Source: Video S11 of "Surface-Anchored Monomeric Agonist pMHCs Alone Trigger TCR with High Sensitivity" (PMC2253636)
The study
The authors ask what is needed for the T cell receptor (TCR) to start signalling. They put mouse T cells on artificial surfaces or on antigen-presenting cells, read intracellular calcium, and test the role of the actin cytoskeleton with the drug cytochalasin D.

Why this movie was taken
It is the no-drug arm of a set of control films in which the TCR is targeted with antibody instead of antigen. AD10 TCR transgenic CD4+ T cells from mice, loaded with the calcium dye fura-2, sit on poly-L-lysine-coated cover glass in a flow chamber. Biotinylated anti-Vβ3 antibody KJ25 (10 µg/ml), which binds the TCR, is added for 10 min and washed away; streptavidin (10 µg/ml), which links the bound antibodies together, is then added. Pseudocolour shows the calcium level (340/380 nm fura-2 ratio); no colour key is given. Single panel, no printed clock or scale bar. Playback is 50 times real time; the general methods give 5 s between images, but this is not stated for this clip.

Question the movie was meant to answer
Does calcium in untreated T cells change during these additions, and if so when, how strongly and in how many cells?

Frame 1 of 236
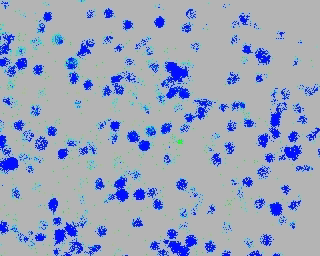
These are mouse CD4+ T cells at rest, held to the glass by the positive charge of poly-L-lysine rather than by any TCR ligand. From other work, when TCRs are brought together, Lck phosphorylates the CD3 and ζ chains, ZAP-70 and LAT are recruited, and PLCγ1 makes IP3. IP3 empties the ER calcium store, and store depletion opens Orai channels in the plasma membrane, so cytosolic calcium rises within seconds to minutes and can stay high or oscillate.

The experiment splits receptor engagement into two steps. Bivalent KJ25 can at most pair Vβ3 TCRs, whereas streptavidin, with four biotin sites, can gather the antibody-bound receptors into larger clusters. Actin is undisturbed here, so these cells set the normal response.

Nearly all of the hundred or more cells, single or in clumps, share one fura-2 ratio. Without a key I take this to be the low, resting level, to be tested by what follows. A few cells read slightly differently, and one small spot near the centre differs more; it could be a spontaneously active cell or debris. Many cells appear speckled, probably because weak dye signal falls near the display threshold, so the speckle should not be read as local calcium signals.

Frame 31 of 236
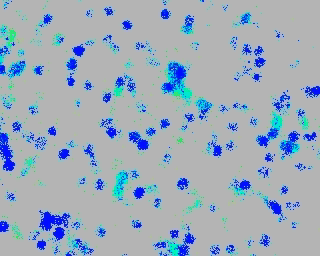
A minority of the T cells now raise their calcium, one by one rather than together, while most single round cells stay at the starting ratio. In the central clump, the lower cells shift by frame 11, are strongest around frame 16 and remain raised at frame 31. A touching pair in the lower half follows only around frames 26 to 31, along with parts of the clumps toward the right edge. This supports reading the shared starting ratio as resting, though the direction is still inferred without a key.

Scattered onset argues against a synchronous response of the whole population. If KJ25 is already present, limited TCR pairing might push some cells over threshold; contact signals between clumped cells or handling could also do it. The addition time is not marked, so I cannot choose.

Several cells elongate, shift and gather with neighbours, as expected with working actin. The small central spot barely changes, making debris more likely than an active cell.

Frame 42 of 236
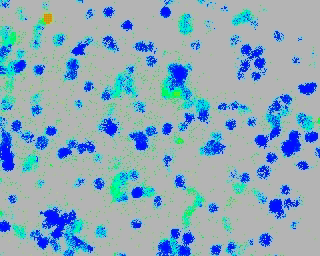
One single T cell near the upper left now makes a calcium rise far stronger than any before it. It sits near the resting ratio through frame 39, is clearly raised at frame 40 and stands far outside its neighbours' range from frame 41 to frame 42. So abrupt a jump would fit store release followed by Orai entry, though membrane damage could do the same. It also strengthens the reading of the shared ratio as resting.

Elsewhere responses are weaker and out of step. The base of the central clump, already raised, climbs to a second and higher peak around frames 38 to 40; the climb has begun by frame 33, so a cell group that has responded once can still add to its signal. The small group to its left, where one cell was raised before, lifts more broadly by about frame 38, and a top-centre pair peaks around frames 35 to 37 then partly falls. A cell group near the right edge returns to resting, so these signals can be transient. Most cells stay low, so there is still no population-wide response.

At frame 34 many cells fill in while specks appear in cell-free areas, so this is a brightness change, perhaps from a solution exchange, rather than calcium.

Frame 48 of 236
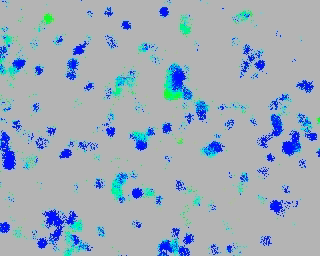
The strongly responding T cell near the upper left is now bringing its calcium back down. It holds near its peak through frame 44, falls at frames 45 to 46, then levels off still well above rest. A drop within a few frames fits pumps (PMCA at the plasma membrane, SERCA into the ER) outpacing a waning release or entry, with some Orai influx probably left over. This partial recovery, with the cell still holding dye, makes the membrane damage I raised earlier less likely.

New modest rises stay local. The upper part of a small clump below the central one goes up at frame 45 and stays up while its lower neighbour remains at rest, and the lower cell of the top-centre pair rises again by frame 48. The base of the central clump remains raised, so some signals are sustained.

Most cells stay at rest. Many thin out at frame 43 as background specks vanish, so that is a brightness drop, not calcium.

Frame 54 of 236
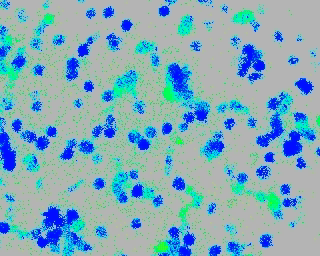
Two more T cells raise their calcium, each on its own schedule. A cell in the lower right, at rest at frame 48, begins rising at frame 49 and climbs over several frames, while cells touching it stay low. In the clump at the lower edge, one cell jumps between frames 53 and 54 without its neighbours. A gradual climb and an abrupt jump suggest that each cell crosses its own threshold for IP3-driven release, with Orai entry probably following.

Recovery continues too: the upper cell of the small clump below the central one drifts back toward rest from about frame 51. The upper-left responder and the base of the central clump remain raised.

Most cells hold at rest, so there is still no population-wide response. Their sudden filling-in at frame 49 is a brightness rise, possibly from solution handling; the background specks read as an intermediate ratio, so the apparent elevation in thin, dim strands is not reliable calcium evidence.

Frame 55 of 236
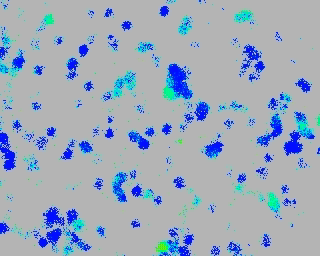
The T cells show no new calcium response over this single interval. Cells across the field thin out and drift slightly toward the resting ratio just as the background specks vanish, so this is a brightness drop that reverses the frame 49 change, not coordinated calcium clearance.

The dimming does help separate real signals from background. The cell in the lower-edge clump stays well above its neighbours, perhaps slightly higher than before, so its jump at frame 54 was not one-frame flicker. Its IP3-driven release, or the Orai entry that probably follows, is still outpacing the pumps. The lower-right responder, the base of the central clump and the upper-left cell also remain raised; their slightly lower readings cannot be taken as recovery.

By contrast, much of the apparent elevation in the dim strands and along the left-edge cells fades with the background, supporting the earlier caution. Most cells remain at rest, so calcium signalling is still confined to scattered individuals.

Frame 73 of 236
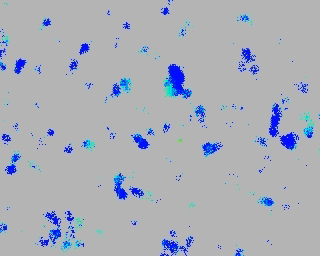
The T cells that had raised their calcium are now mostly bringing it back down, each at its own pace. The lower-edge clump cell stays high through frame 61, drops by frame 64 and is near rest by frame 70. The lower-right responder peaks around frame 58 and then declines in steps, while the upper-left cell loses its residual elevation gradually and is near rest by about frame 66. These falls are under way before the field first dims at frame 66 and darkens sharply at frames 71 to 72, so they are mostly real recovery: pumps outpacing a fading release and Orai entry, probably because TCR signalling in these cells is too weak or brief to sustain IP3.

Other cells go the opposite way. A right-edge cell peaks around frames 58 to 61, and a small cell standing alone between the lower-left and bottom clumps drifts upward from frame 56 onward. The upper cell of a pair beside the central clump reads high only at frame 58, too brief to count as a response. The upper-right cell of the lower-left clump holds a modest rise throughout, and the base of the central clump remains raised, though lower.

Most cells stay at rest, so nothing here yet resembles the broad response that effective cross-linking might produce.

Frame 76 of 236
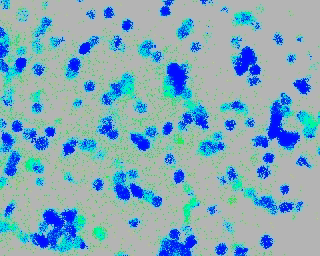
The T cells remain mostly at rest, with no strong new calcium response in these few frames. Cells across the field fill in at frame 74, thin out at frame 75 and return in the same places at frame 76, so they are still attached and dye-loaded. Calcium entry and pump-driven clearance would not switch the whole population on and off in step with cell-free background. This alternation also weakens my earlier suggestion of solution exchange; unstable illumination or detection is more likely.

The bright, compact cells are the most reliable readout, and they hold the resting ratio throughout. Many dim cells and clump edges read higher at frames 75 and 76, where they drift toward the background ratio. The base of the central clump is different: it reads above the rest of the clump at frames 73 and 74 as well as at frame 76, so its lasting signal does not depend on bright background. The lone round cell between the lower-left and bottom clumps also stays raised across bright and dim frames, though it is faint enough that background may add to its reading. Effective TCR clustering has yet to show itself as a population-wide rise.

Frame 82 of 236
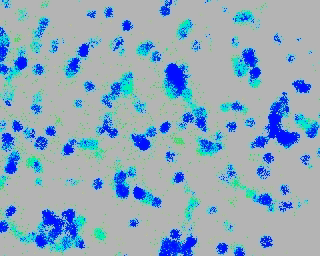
Several T cells raise their calcium within a few frames, on different schedules. The right-hand cell of the group left of the central clump climbs to a clear peak around frame 78 and eases only slightly by frame 82. In the upper-right clump, the lowest cell goes up abruptly at frame 78, partly falls and rises again at frame 82, while the left-hand cell stays near rest through frame 81 and rises only at frame 82. The cells between them stay low. Different onset times argue against one signal passing through the whole clump at once; separate threshold crossings, with store release the probable first step, fit better. A single raised frame cannot show whether Orai entry will sustain the left-hand cell's rise.

The rises at frame 78 come as background specks become fewer, so they are not background bias. The base of the central clump stays raised through frame 81 and eases at frame 82, probably as pumps begin to outpace calcium supply. The lone round cell between the lower-left and bottom clumps holds its elevation throughout.

Most compact cells hold at rest, so signalling remains scattered, with no population-wide response.

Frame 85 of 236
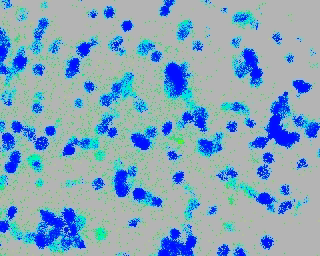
The T cells show no new calcium response, and the two responders in the upper-right clump are falling back. The field is very dim at frames 83 and 84, which pushes most readings down, so frame 85 is the fairer comparison with frame 82. By then the left-hand cell has lost roughly half its rise but still reads above its earlier resting level, and the lowest cell is close to rest. A modest rise undone within a few frames suggests a brief release that sustained Orai entry did not follow.

Older signals fade too. The base of the central clump reads lower at frame 85, probably because pumps are clearing its calcium, while a small cell at its lower right remains modestly raised. The right-hand cell of the group to the left has also fallen clearly from its earlier peak, though it stays above its neighbours. By contrast, the lone round cell between the lower-left and bottom clumps keeps the same elevation in the dim frames, when background specks almost vanish, and at frame 85. Its signal is therefore real, and so long a plateau fits continued calcium entry.

Compact cells return at frame 85 still at rest, so there is no population-wide response.

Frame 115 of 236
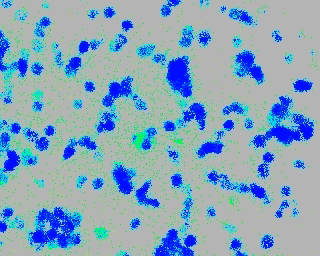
The T cells keep signalling one at a time, and two responses in this interval are sustained. In the small clump just left of the debris-like spot near the centre, one cell flickers upward at frame 93, climbs steadily from about frame 98 and is far above its near-resting lower partner at frame 115. The lone round cell between the lower-left and bottom clumps, raised since before frame 76, holds its elevation through the whole interval, more than two minutes at 5 s per frame. Store release alone would probably fade, so Orai entry is likely holding both up.

A cell in the upper arm of the large right-hand clump rises at frame 105, peaks around frame 110 and has partly recovered by frame 115, which is more like a brief release cleared by pumps. The lower-left clump shows a modest rise across many of its cells at frames 100 to 105, then returns toward rest; shared contact signals could explain this.

The group left of the central clump has now recovered. Cells keep elongating and regrouping, consistent with working actin, but most hold resting calcium, so there is still no population-wide response.

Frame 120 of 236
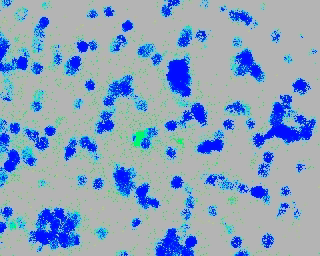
One T cell, in the small clump near the centre, keeps its calcium high throughout while its touching partners stay near rest. If the 5 s spacing applies, it has been raised for well over a minute, which supports continued Orai entry over a single store release. The confinement to one cell also argues against a signal shared freely through contact.

The lone round cell between the lower-left and bottom clumps now ends its own long response: it eases from about frame 115 and has lost much of its elevation by frame 120. Background specks stay plentiful through frame 119, so the start of this fall is real, and pumps are probably overtaking a closing Orai entry after more than three minutes. In the large right-hand clump, the upper-arm cell finishes recovering, its last elevated patch fading around frames 119 to 120.

Modest rises appear nearby: the left cell of the arched group above the sustained responder goes up at frame 119, and the elongated clump below it reads slightly higher from about frame 119. Both partly persist at frame 120 despite fewer background specks, so they may be weak responses, but need confirmation. Most other cells hold at rest, with no sign yet of a population-wide response.

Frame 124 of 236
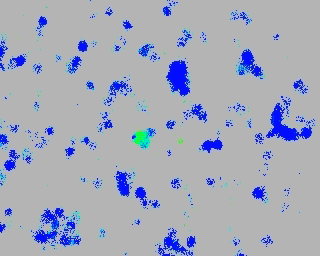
A second T cell in the small clump near the centre now raises its calcium, beside the partner that has stayed high. This lower cell is near rest through frame 121, rises at frame 122 and is still raised, though less than its neighbour, at frame 124. All four frames are similarly dim and nearly free of background specks, so this rise is not background bias. It weakens my frame 120 argument against a contact signal: a delayed influence from the active partner is possible, as is independent threshold crossing, with IP3-driven release the probable first step.

In the lower-left clump, the upper-right cell, which has carried a modest elevation on and off since before frame 76, is again raised at frames 122 to 123 and slightly weaker at frame 124, so it probably signals in repeated weak bouts. A central cell in the same clump shows a slight rise at frame 124 that needs confirming.

The arched group and elongated clump lose the weak rises I suggested once the field dims; dim frames also push readings down, so those rises stay unconfirmed. Most detectable cells remain at rest.

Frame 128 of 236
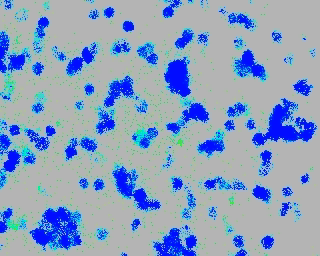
The longest-lasting strong responder, in the small clump near the centre, is now bringing its calcium down. It is still high at frame 125, falls over frames 126 to 128, and ends only modestly raised. Its lower partner, which rose at frame 122, is already close to rest at frame 128, so its response was much briefer. Brighter background from frame 125 would push readings up rather than down, so both falls are real. The pumps are probably now outpacing calcium supply as IP3 fades, the ER refills and Orai channels close. Their overlapping decline leaves a shared contact influence possible, but does not show one.

In the lower-left clump, the upper-right cell also eases toward rest, and the slight rise I suggested in a central cell is not confirmed. The faint left-edge cells read high only as the background brightens, so I do not count them as responders.

Most compact cells stay at rest, with no population-wide response.

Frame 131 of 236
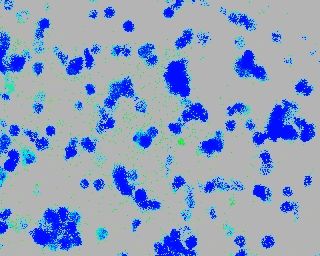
The T cells mostly hold resting calcium, while the long-lasting responder in the small clump near the centre continues its recovery. It still reads slightly above its lower partner at frames 129 and 130, when the field dims and background specks almost vanish, so its residual elevation is real. By frame 131 the elevation is fainter and limited mainly to its upper-left part, while the partner is at rest. Pumps are probably clearing the last calcium as Orai entry closes down.

The lone round cell just right of the lower-left clump, which ended its long response around frame 120, reads a little higher again at frame 131 than at frame 128, with no brighter background. This may be a weak second response, but it is too faint to read in the dim frames, so I cannot confirm it.

The cell beside the left-edge pair keeps a slight elevation even in the dim frames, so my dismissal of the left-edge cells at frame 128 may have been too broad. There is still no population-wide response.

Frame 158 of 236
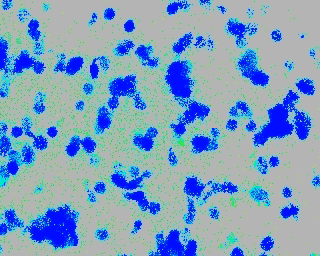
Two more T cells raise their calcium, again independently. The compact cell at the right end of the strand in the lower right is at rest through frame 140, begins to rise by about frame 145, is strongest around frames 153 to 154 and only partly recovered at frame 158. It spreads and elongates as it rises, so thinner dye signal may exaggerate the change, but nearby cells of similar dimness stay lower. The slow return suggests some Orai entry outlasting store release. In the upper-right clump, the upper cell rises modestly by about frame 149, peaks around frames 152 to 154 and is easing by frame 158, while its lower neighbour stays at rest.

Older signals fade: the small central clump nears rest, and the lone round cell beside the lower-left clump reads lower at frame 158 despite brighter background, so its weak second response was probably real.

The pair below the large right-hand clump separates, showing that contacts remain dynamic with actin intact. Most cells stay at rest, with no population-wide response.

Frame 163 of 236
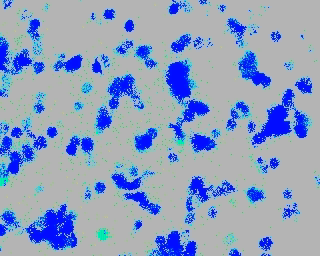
Two T cells now raise their calcium, again one by one. The lone round cell between the lower-left and bottom clumps is close to rest through frame 160, reads slightly higher at frame 161 and is far above its neighbours at frame 163. This is the same cell that held a raised level for more than three minutes until about frame 116, so one cell can recover and fire again. The low cell at the left edge also rises by frame 163. The background is dimmer than at frame 158, so neither rise is background bias. A small step followed by a steep climb would fit a cell crossing its IP3 threshold, with store release first and Orai entry probably following. The round cell touches no neighbour, so contact is not required for its response.

The lower-right strand cell is still modestly raised at frames 160 and 161, then becomes compact and is near rest at frame 163. Its resting appearance in the dim frames 159 and 162 is not reliable, because dim frames push readings down; its recovery therefore took about ten frames from its peak. The upper cell of the upper-right clump is also nearly back at rest.

Most cells remain at rest, without a population-wide response.

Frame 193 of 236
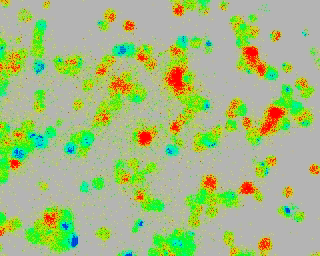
The T cells now mount the population-wide calcium response that had been missing. Nearly all are still at rest at frame 178, except the lower-right strand cell, which has already risen. By frame 183 most cells are clearly raised, and many climb further through frames 188 to 193. Background specks also shift toward higher ratios late on, but they are nearly absent at frame 183, so the initial rise is not background bias.

Near-synchronous onset after scattered firing points to a shared stimulus, probably streptavidin gathering KJ25-bound TCRs into clusters, though its addition is unmarked. Store release probably starts the rise, and the lasting elevation fits Orai entry.

Strength still varies between touching cells: parts of the central and right-hand clumps become very high, while the lower-left and bottom clumps lag and a few cells stay low. Differences in receptor density, streptavidin access or signalling threshold could explain this. The isolated round cell, partly recovered after frame 163, rises again, so its earlier response did not prevent another.

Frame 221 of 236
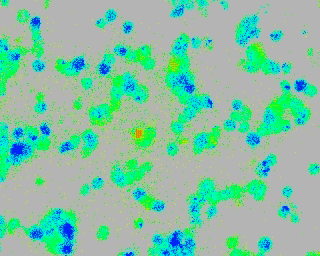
The T cells now end their collective calcium response, and most are on the way back toward rest. The high phase holds through frame 198, and the strongest cells stay high at frame 202 even with background specks nearly gone. Most cells have begun to fall by frame 207 and drop steadily through frames 216 to 221, where a typical cell has undone somewhat more than half of its rise but still reads clearly above its level before the response. The specks drift down too and can hold readings up, so part of the remaining elevation may be optical, but many compact cells end well below them, so much of the fall is real.

Pumps are probably outpacing Orai entry as IP3 fades, perhaps because cross-linked TCRs are internalized or signal only briefly. The elevation I took as lasting at frame 193 was a transient, about two to four minutes wide at half height in most cells if frames are 5 s apart.

Recovery is staggered. The lagging lower-left clump climbs further in places until frame 202, then falls; the large upper-right responder is still high at frame 207. At frame 221 one cell in the small central clump is strongly raised, and another on the left side of the central clump is also well behind, so shutdown, like onset, varies between cells.

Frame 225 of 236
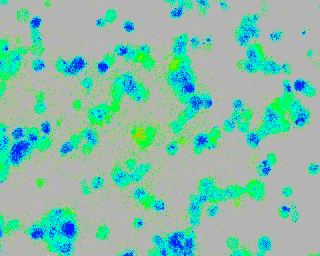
The T cells continue to recover from the collective response, and the most strongly raised cells are lowering their calcium too. In the small central clump, the upper-left cell falls from strongly raised at frame 221 to moderately raised at frame 222 and then changes little through frame 225, staying well above its partners. The dimming at frame 222 exaggerates the step, but the lower level persists when brightness returns, so most of it is real. A cell on the left side of the central clump stays raised through frame 223 and eases slightly by frames 224 to 225.

Both keep their elevation while the background specks nearly vanish at frames 222 to 224, so it is real. Residual Orai entry probably still offsets the pumps there, perhaps because their TCR signal lasts longer.

Many compact cells are low when brightness returns at frame 225, and parts of the large right-hand clump read lower than at frame 221, though its upper cell holds a moderate elevation. Recovery is not complete, since many cells still read above their level before the response. No second collective rise appears.

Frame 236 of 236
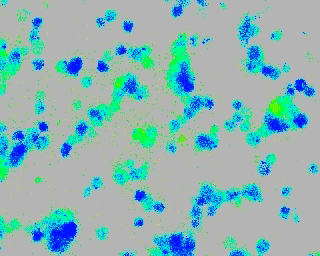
The T cells are still slowly clearing calcium from the collective response, and the strongest signals are again confined to individual cells. In the small central clump, the upper-left cell eases gradually from frame 225 to 236 and ends only slightly above its partners, and the raised cell on the left of the central clump also comes down, so residual Orai entry is probably being outpaced by the pumps. The right end of the lower-right strand and the lower cells of the large right-hand clump move back toward rest. Many other cells still read above their level before the response, so recovery is incomplete, although background may add to their readings.

Against this decline, the upper cell of the large right-hand clump, steady at a moderate level until about frame 231, rises by frame 234 and stays raised, and the left cell of the arched group goes up from about frame 229. Both go against the general downward drift, so they are probably new releases of stored calcium.

Overall, these untreated cells fire sporadically, then give one near-synchronous, uneven transient in most cells, probably when streptavidin clusters KJ25-bound TCRs. With the additions unmarked, that cause remains an inference. No second collective rise follows.

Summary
In these T cells, antibody-bound TCRs gathered into clusters should activate Lck, ZAP-70 and PLCγ1. IP3 then releases ER calcium, Orai entry prolongs the rise and pumps restore rest. The movie shows only the calcium outcome, so this pathway comes from other work. Times assume 5 s per frame.

At frame 1 nearly all cells share a low ratio. Through frame 178 (about 15 min) most stay there while scattered cells fire independently: an upper-left cell at frame 40, a lower-edge clump cell at frame 54, a small-clump cell near the centre from about frame 98 to 128, and a lone round cell that stays raised from about frame 74 to 116 and fires again at frame 163. Most cells then rise nearly together, crossing a clearly raised level between about frames 180 and 186, roughly 30 s. The high phase lasts until about 198 to 202, then falls; a typical cell spends nearly three minutes above half of its peak.

Somewhat more than half of the rise is undone by frame 221. At frame 236 many cells still read above their earlier level, so recovery is incomplete, although dye loss or background may contribute.

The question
Yes, calcium changes, but the movie answers only partly. The clear response is a collective rise in most cells, starting around frames 179 to 180, strong by 193 and more than half reversed by 221. Before it, only a minority respond, one at a time (frames 55, 115 and 163). This pattern fits weak or no response to KJ25 alone and a strong response to streptavidin cross-linking, with actin intact. However, neither addition is marked, so I cannot assign the rise to streptavidin or the sporadic firing to KJ25. Without a colour key, strength is relative, and flickering brightness prevents a reliable responder count. In the two companion films, with cytochalasin D given beforehand or together with streptavidin, most cells also show a late, near-synchronous rise that later declines, so this rise does not appear to need intact actin.

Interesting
1. Cells gather into larger clumps before the collective rise (lower-left and right-hand groups, frames 1, 115 and 158). The number of separate cells or clumps falls by about half before the rise, but hardly changes in the companion film of cells pretreated with cytochalasin D, which favours actin-driven motility with adhesion. KJ25 bridging cells could add to it. Test with LFA-1 blockade, KJ25 Fab fragments and an antibody-free film.

2. Single cells fire before the collective rise, even without visible neighbours, and one lone cell does so at least twice (frames 74 to 116 and 163). Several examples are secure. Raised cells are rarer at this stage in the pretreated companion film, though display settings may differ. In other work, some mouse CD4+ T cells show weak, transient calcium rises on presenting cells without added antigen [PMC6288997]. TCR pairing, contact with the coated glass or spontaneous activity could explain the firing here. Test with antibody-free films, a non-binding control antibody, Src-family kinase inhibition and calcium-free medium.

3. The collective response is brief, and neighbours differ in strength and recovery: one small-clump cell stays well above its partners from frame 221 and nearly joins them by 236. The variation is fairly certain, but the cause is a guess: TCR number, streptavidin access, receptor internalization or pump capacity. Lack of CD28 engagement may matter, since antibodies to TCR and CD28 together give a more sustained response than either alone in human T cells [PMC6288997]. Test by adding anti-CD28, by imaging labelled KJ25 and streptavidin with calcium in the same cells, tracking internalization and blocking Orai.

